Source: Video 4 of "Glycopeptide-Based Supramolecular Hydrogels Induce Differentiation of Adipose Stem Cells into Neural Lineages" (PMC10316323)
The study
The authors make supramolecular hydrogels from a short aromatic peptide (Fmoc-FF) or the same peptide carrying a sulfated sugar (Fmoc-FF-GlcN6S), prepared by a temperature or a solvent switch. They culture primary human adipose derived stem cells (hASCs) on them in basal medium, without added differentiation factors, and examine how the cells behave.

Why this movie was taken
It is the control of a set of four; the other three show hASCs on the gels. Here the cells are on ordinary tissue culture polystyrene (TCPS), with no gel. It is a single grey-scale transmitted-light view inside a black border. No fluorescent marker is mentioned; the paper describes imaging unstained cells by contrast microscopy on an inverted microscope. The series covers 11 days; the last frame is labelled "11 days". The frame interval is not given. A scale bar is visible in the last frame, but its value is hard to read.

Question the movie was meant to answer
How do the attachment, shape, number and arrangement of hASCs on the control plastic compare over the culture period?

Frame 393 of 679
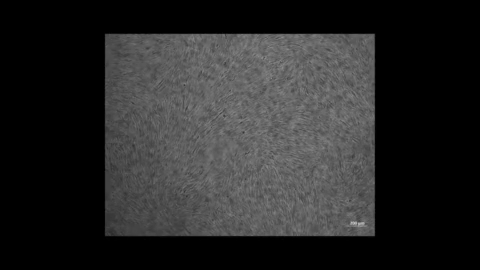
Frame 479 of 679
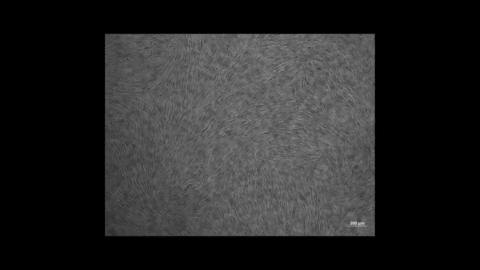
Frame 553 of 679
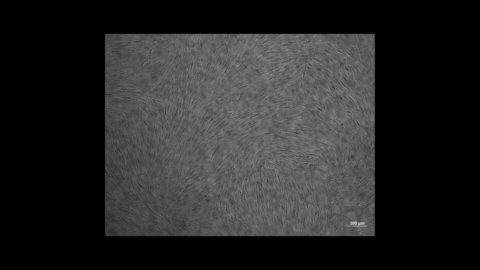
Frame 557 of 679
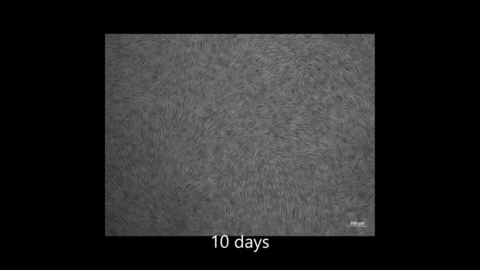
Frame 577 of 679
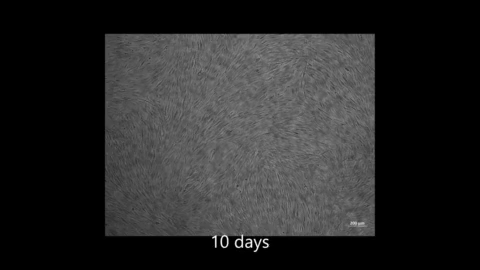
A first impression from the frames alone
Orientation defects stay in place for days while the cells around them keep shifting. Seen: where streams of different direction meet, the pointed junction and the fan keep their places from day 8-9 to day 11, although many fine streaks around them are replaced. Established: comet-like half-turn defects in freely flowing active nematics tend to propel themselves, and crowding or substrate friction can suppress this. Inference: these defects are probably pinned, by friction with the plastic, jamming, or matrix the cells laid down. The background does not mention a lasting topological pattern on plain plastic. Defect charge is judged by eye from texture.

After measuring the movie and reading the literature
Cell-alignment junctions stay put while fine texture changes
In one crowded sheet of human fat-derived stem cells on plastic, a point where differently oriented cell streams meet stayed in nearly the same place for over two days, although about half of the fine image pattern had changed.

Three tests this claim would need could not be made: single cells were not tracked, there is no second field on plastic, and nothing here reports matrix. What follows is one field.

By day 8 the adipose stem cells on plastic form a dense sheet of spindle cells arranged in streams. Where streams meet, the direction field leaves half-turn defects. The first reader saw two such places keep position to day 11 while fine streaks changed. I confirm the junction firmly and the fan less firmly.

Raw frames carry a slow mottle and give many false defects; on them the junction appears in 4 of 6 sampled frames. I therefore split frames 345-673 into 11 separate blocks and mapped only what changed inside each. The maps share no frames, yet agree at 0.83 between neighbours, falling to 0.68 between first and last. Gain, focus or shift change of a fixed image explains 0.5% of the change, and changes occur at different pixels in different blocks. In the almost cell-free gel the same test gives about 0.04, though a simpler difference test gave 0.47 there and is not relied on.

The junction is +1/2 in 11 of 11 blocks on medium and large loops and 8 of 11 on the smallest. It moved about 10 px net, roughly 100 um in 2.2 days. The fan is +1/2 in 9 of 11 blocks on the medium loop, but 4 and 6 of 11 on the others, because a -1/2 lies close below it. A -1/2 on the left holds in 9 to 11 of 11. The position tracks were gated to 16 px, so their spread is a lower bound. Over about 2.4 days the fine image correlation fell to 0.47, while a coarser band kept 0.72: change is real but slow and partial.

The cause is untested. Comet-like defects should move in a freely flowing active sheet and here do not, so suppression is a fair inference. Crowding alone and matrix with crowding are about equally likely. The static part of the image agrees only 0.39 with the changing direction, and gliding along streams is barely visible; both speak against a visible guiding scaffold. Scratches in the plastic are not excluded.

The source paper uses this plastic only as a control and does not discuss orientation in what I read. Stationary, matrix-stabilised defects are already published in myoblast sheets, including return of defects after reseeding. What remains is a new cell type, bare plastic and a longer duration: a new case of a known kind.

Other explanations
1. Crowding or near-jamming, low activity and substrate friction, without matrix guidance: about 45%. For: 0.72 of the coarser pattern persists over 300 frames, and the changing part mostly fades in place with slight spread along the director (second moment 0.80 to 1.07 px2 in 8 frames). Against complete arrest: the fine pattern falls to 0.47, though part of that could be changing appearance rather than moving cells. The movie does not separate this from matrix.
2. Image artefact (static texture flicker, focus, compression grid): about 5%. Against: 0.5% explained variance, change-map correlation 0.16-0.00 against flicker 0.75, off-axis agreement 0.86, early-late about 0. For: the simple block-difference statistic gave 0.47 in the almost cell-free Fmoc-FF gel, with pixel r 0.20, so it is not specific alone; the within-block test gave about 0.04 there.
3. Scratches or moulding marks in the plastic guide the cells: about 10%. Not testable, because early and late views cannot be matched (r=0.02).

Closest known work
Nearest: PMC13594122 (opened by passages), primary chick myoblasts: a subset of defects lasts the entire recording; matrix coupling stabilises them, and cells reseeded on decellularised matrix re-form +1/2 and -1/2 at the same places. That is the test the first reader proposed, done in another cell type.
PMC10019763 (opened by passages), C2C12 myoblasts: some +1/2 defects stay stationary for about 15 h (<10 um/h) through secreted matrix, while cells still move along the field; they nucleate crisscross bilayers.
LEFT AS NEW: the cell type (human adipose stem cells), bare TCPS, and a duration over 2 days. No mechanism is added.
PMC10878985 (opened by passages): keloid fibroblasts align matrix; stationary defects not seen in the passages read.
PMC2107743 (Elsdale and Foley 1969): could not be opened; PMC10019763 cites it for immobile frontiers between oriented domains.
PMC11459176: abstract only.
Searches for mesenchymal or adipose stem cell defects returned no such case.

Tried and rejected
Structure tensor on raw frames: 17-71 defects per frame, mostly noise, not used for charge. First block, frames 315-343: agrees poorly (0.45-0.59) after the initial image change, excluded later. Gliding speed from rotated cross-correlation: inconclusive, changes mostly fade in place and the time filter biases long lags. Block-difference agreement as sole evidence: rejected, since the Fmoc-FF gel gave 0.47. TCPS days 2-3 also show some lasting orientation (0.39 falling to 0.19-0.25; 0.27), so persistence is stronger late but not exclusive to it. Whether the defects existed on days 2-3: not testable. Not run: single-cell tracking, and defect tracking in the T gel.

